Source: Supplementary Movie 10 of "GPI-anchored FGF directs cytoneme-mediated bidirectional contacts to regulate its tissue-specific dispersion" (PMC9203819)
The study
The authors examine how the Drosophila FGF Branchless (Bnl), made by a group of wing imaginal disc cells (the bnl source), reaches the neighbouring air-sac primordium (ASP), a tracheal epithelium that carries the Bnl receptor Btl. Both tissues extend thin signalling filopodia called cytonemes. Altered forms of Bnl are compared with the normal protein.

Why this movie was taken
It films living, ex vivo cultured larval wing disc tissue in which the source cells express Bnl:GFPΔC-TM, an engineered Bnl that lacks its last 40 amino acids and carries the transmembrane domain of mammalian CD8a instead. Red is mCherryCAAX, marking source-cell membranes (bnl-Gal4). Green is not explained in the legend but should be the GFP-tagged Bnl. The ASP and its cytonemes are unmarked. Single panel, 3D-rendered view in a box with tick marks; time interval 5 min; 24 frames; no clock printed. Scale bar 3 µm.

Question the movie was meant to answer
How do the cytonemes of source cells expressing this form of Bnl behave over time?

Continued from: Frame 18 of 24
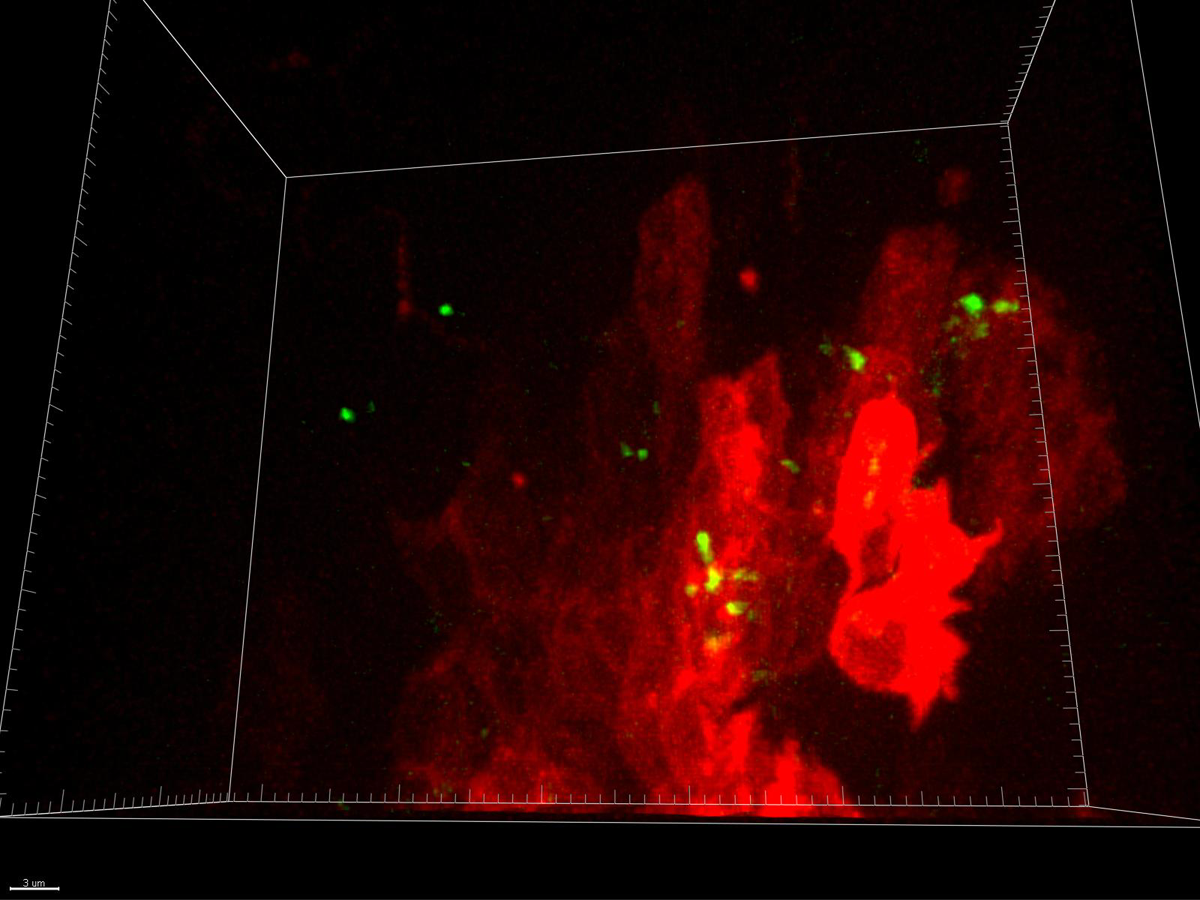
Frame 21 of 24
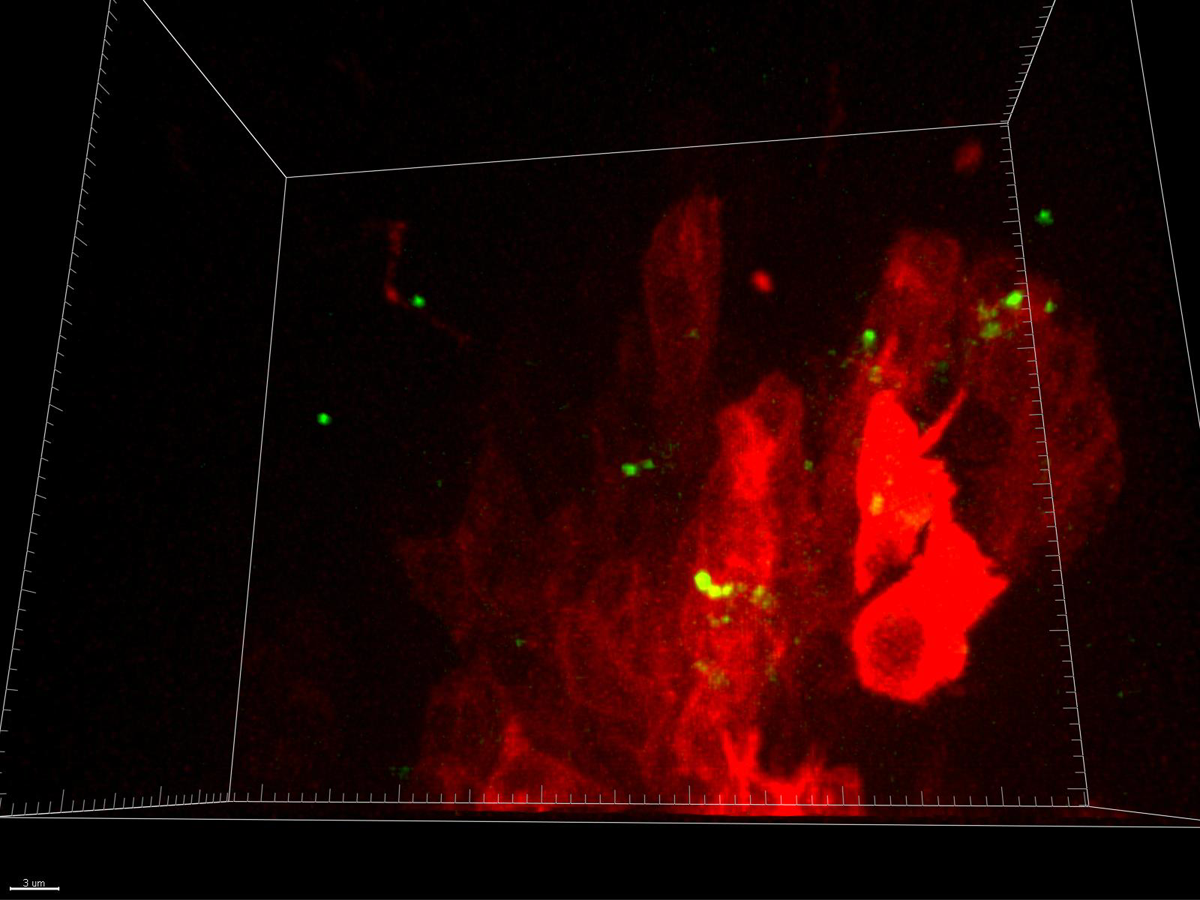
The stranded outer piece of the lower cytoneme stays in place and begins to draw in at its far end. Beyond the swelling its brighter stretch shortens from about 5 to 4 µm and bends within the first 5 minutes. A faint terminal hook of several micrometres is clear at 10 minutes and barely visible at 15, so the shortening is partial withdrawal or tilt out of view. On the source side about 5 µm of shaft is still attached to the swelling, much as before, and it ends freely; it has not rejoined the source. A Bnl punctum moves closer to the swelling in the first 5 minutes, then keeps pace with it, so it may be attached to this piece or to whatever holds it.

In the central source cell, the elongated Bnl punctum continues about 2 µm inward and joins the upper cluster as deeper clusters dim, favouring inward transport and regrouping of vesicles.

The "elongated cell" now looks like two lobes divided by a cleft, perhaps two apposed cells rather than one. Finger-like processes at their border and a rear hook appear by 10 minutes; most are gone 5 minutes later, leaving one prominent spike of 3 to 4 µm.

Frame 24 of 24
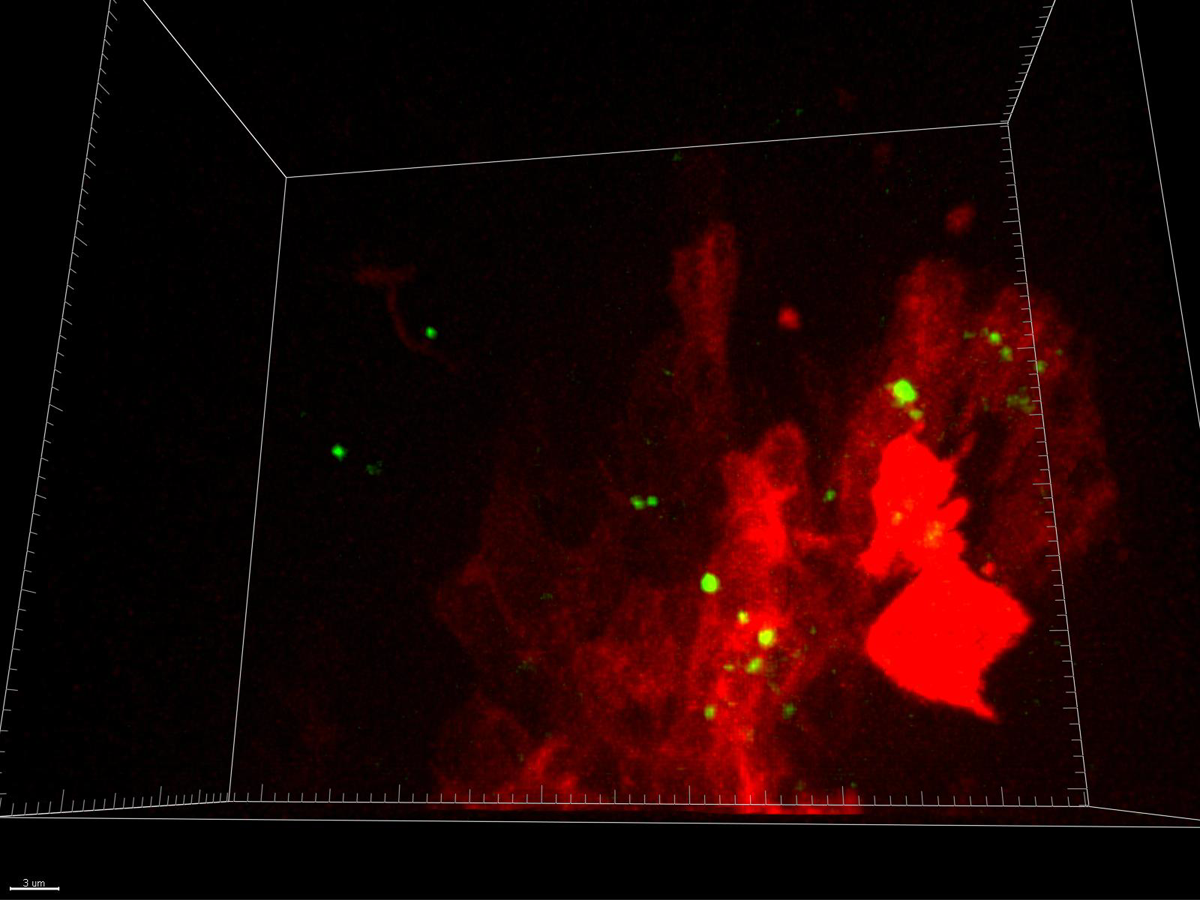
The outer piece of the lower cytoneme ends the movie still present and still cut off from the source cells. Its swelling smooths into a curved shaft, its tip rounds into a knob for two frames, and in the last 5 minutes that knob spreads into a faint crossbar of 3 to 4 µm, perhaps a branch or a sideways fold. A membrane piece that still changes shape nearly an hour after its visible link was lost may keep some cytoskeleton or be moved by an unseen partner; the frames do not separate these. Its neighbouring Bnl punctum moves about 2 µm sourceward, but so does the off-shaft punctum, and a detached mCherry speck near the source moves the same general way, so tissue drift explains this better than transport.

In the central source cell, the upper Bnl cluster breaks up: the brightest punctum stays while others spread deeper, so the earlier gathering was again temporary. Beside the elongated pair's front, Bnl brightens into one cluster, probably as vesicles gather.

A nucleus-like dark area in each lobe strengthens the two-cell reading at 5 and 10 minutes. Both cells keep exchanging processes of about 3 µm within 5 minutes, and the lower becomes angular with a new tail. Source cells carrying this Bnl thus remain dynamic to the end, while contact with the ASP remains untested here.

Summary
Bnl source cells in the wing disc extend cytonemes carrying membrane-anchored ligand, probably toward the unmarked ASP, and lose them in different ways over about 115 minutes. At 0 minutes several slender processes point the same way, with Bnl puncta near some tips. By 10 to 25 minutes two long cytonemes dominate. The upper one, from a strongly labelled elongated cell, collapses from its tip from 25 to 30 minutes and is gone by 40, which fits retraction; its tip Bnl had already been lost. The lower one is two zipped strands. One fades at 35 to 40 minutes, and the other, marked by a swelling, lengthens distally at 45 to 50 as its link to the source thins. That link appears to break at 55 to 60 minutes. The outer piece then goes slack, keeps a free end toward the source, and reshapes in place until 115 minutes. Bnl at the source edge moves inward after the break. Bnl puncta also regroup inside source cells. The elongated "cell", perhaps two apposed cells, makes and loses short protrusions within 5 to 10 minutes and never visibly rebuilds a long cytoneme.

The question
The movie answers this partly. Cytonemes of source cells expressing Bnl:GFPΔC-TM can extend, bend, retract and persist, so the TM-anchored ligand does not freeze them. Frames 1 to 6 show long extensions, frames 6 to 9 one full retraction, and frames 9 to 12 renewed growth. The lower connection lasts at least 55 minutes and then appears to part along its length, between frames 12 and 13, instead of withdrawing from its tip; frames 13 to 24 show a stranded piece and should not be counted as an intact cytoneme. Short processes turn over much faster. In the same study's 20-minute movie of source cells without this construct, several thin source cytonemes vanish within 5 to 10 minutes, so long life fits the engineered ligand, but two or three cytonemes cannot give a typical lifetime and the movies are not matched. Because the ASP is unmarked here, this movie cannot show whether contact, or failure to release ligand, sets persistence.

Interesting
First, the lower cytoneme thins, seems to break, and its outer piece kinks at once and stays out. A ligand that cannot be released could lock source and ASP cytonemes together until pulling snaps one. In the same study's movie with the ASP marked, cytonemes linking ASP and source also stretch and break. Confidence is moderate for breakage and low for its cause; marking both membranes and cutting cytonemes by laser to measure recoil would test this.

Second, a Bnl punctum away from this shaft travels about 7 µm outward between frames 12 and 18. A faint mCherry thread trails from it around frames 11 and 12, so it may start on a very thin source cytoneme and later be carried by the ASP. Confidence is low; a Btl-tagged ASP membrane marker, with faster imaging, would test this.

Third, mCherry specks lie well beyond the source in frame 1 and grow fewer later. Because this Bnl spans the membrane, receiving cells might pull off membrane with it, and broken cytonemes could supply such pieces, although shed fragments, unresolved cytonemes or bleaching also fit. Confidence is low; look for both labels inside marked ASP endosomes, with and without dynamin block.

Fourth, the strongly labelled cells keep reshaping and send processes away from the shared space. They may be motile, delaminating or stressed by culture or overexpression; a caspase reporter, junction markers and cells expressing mCherryCAAX alone would separate these.

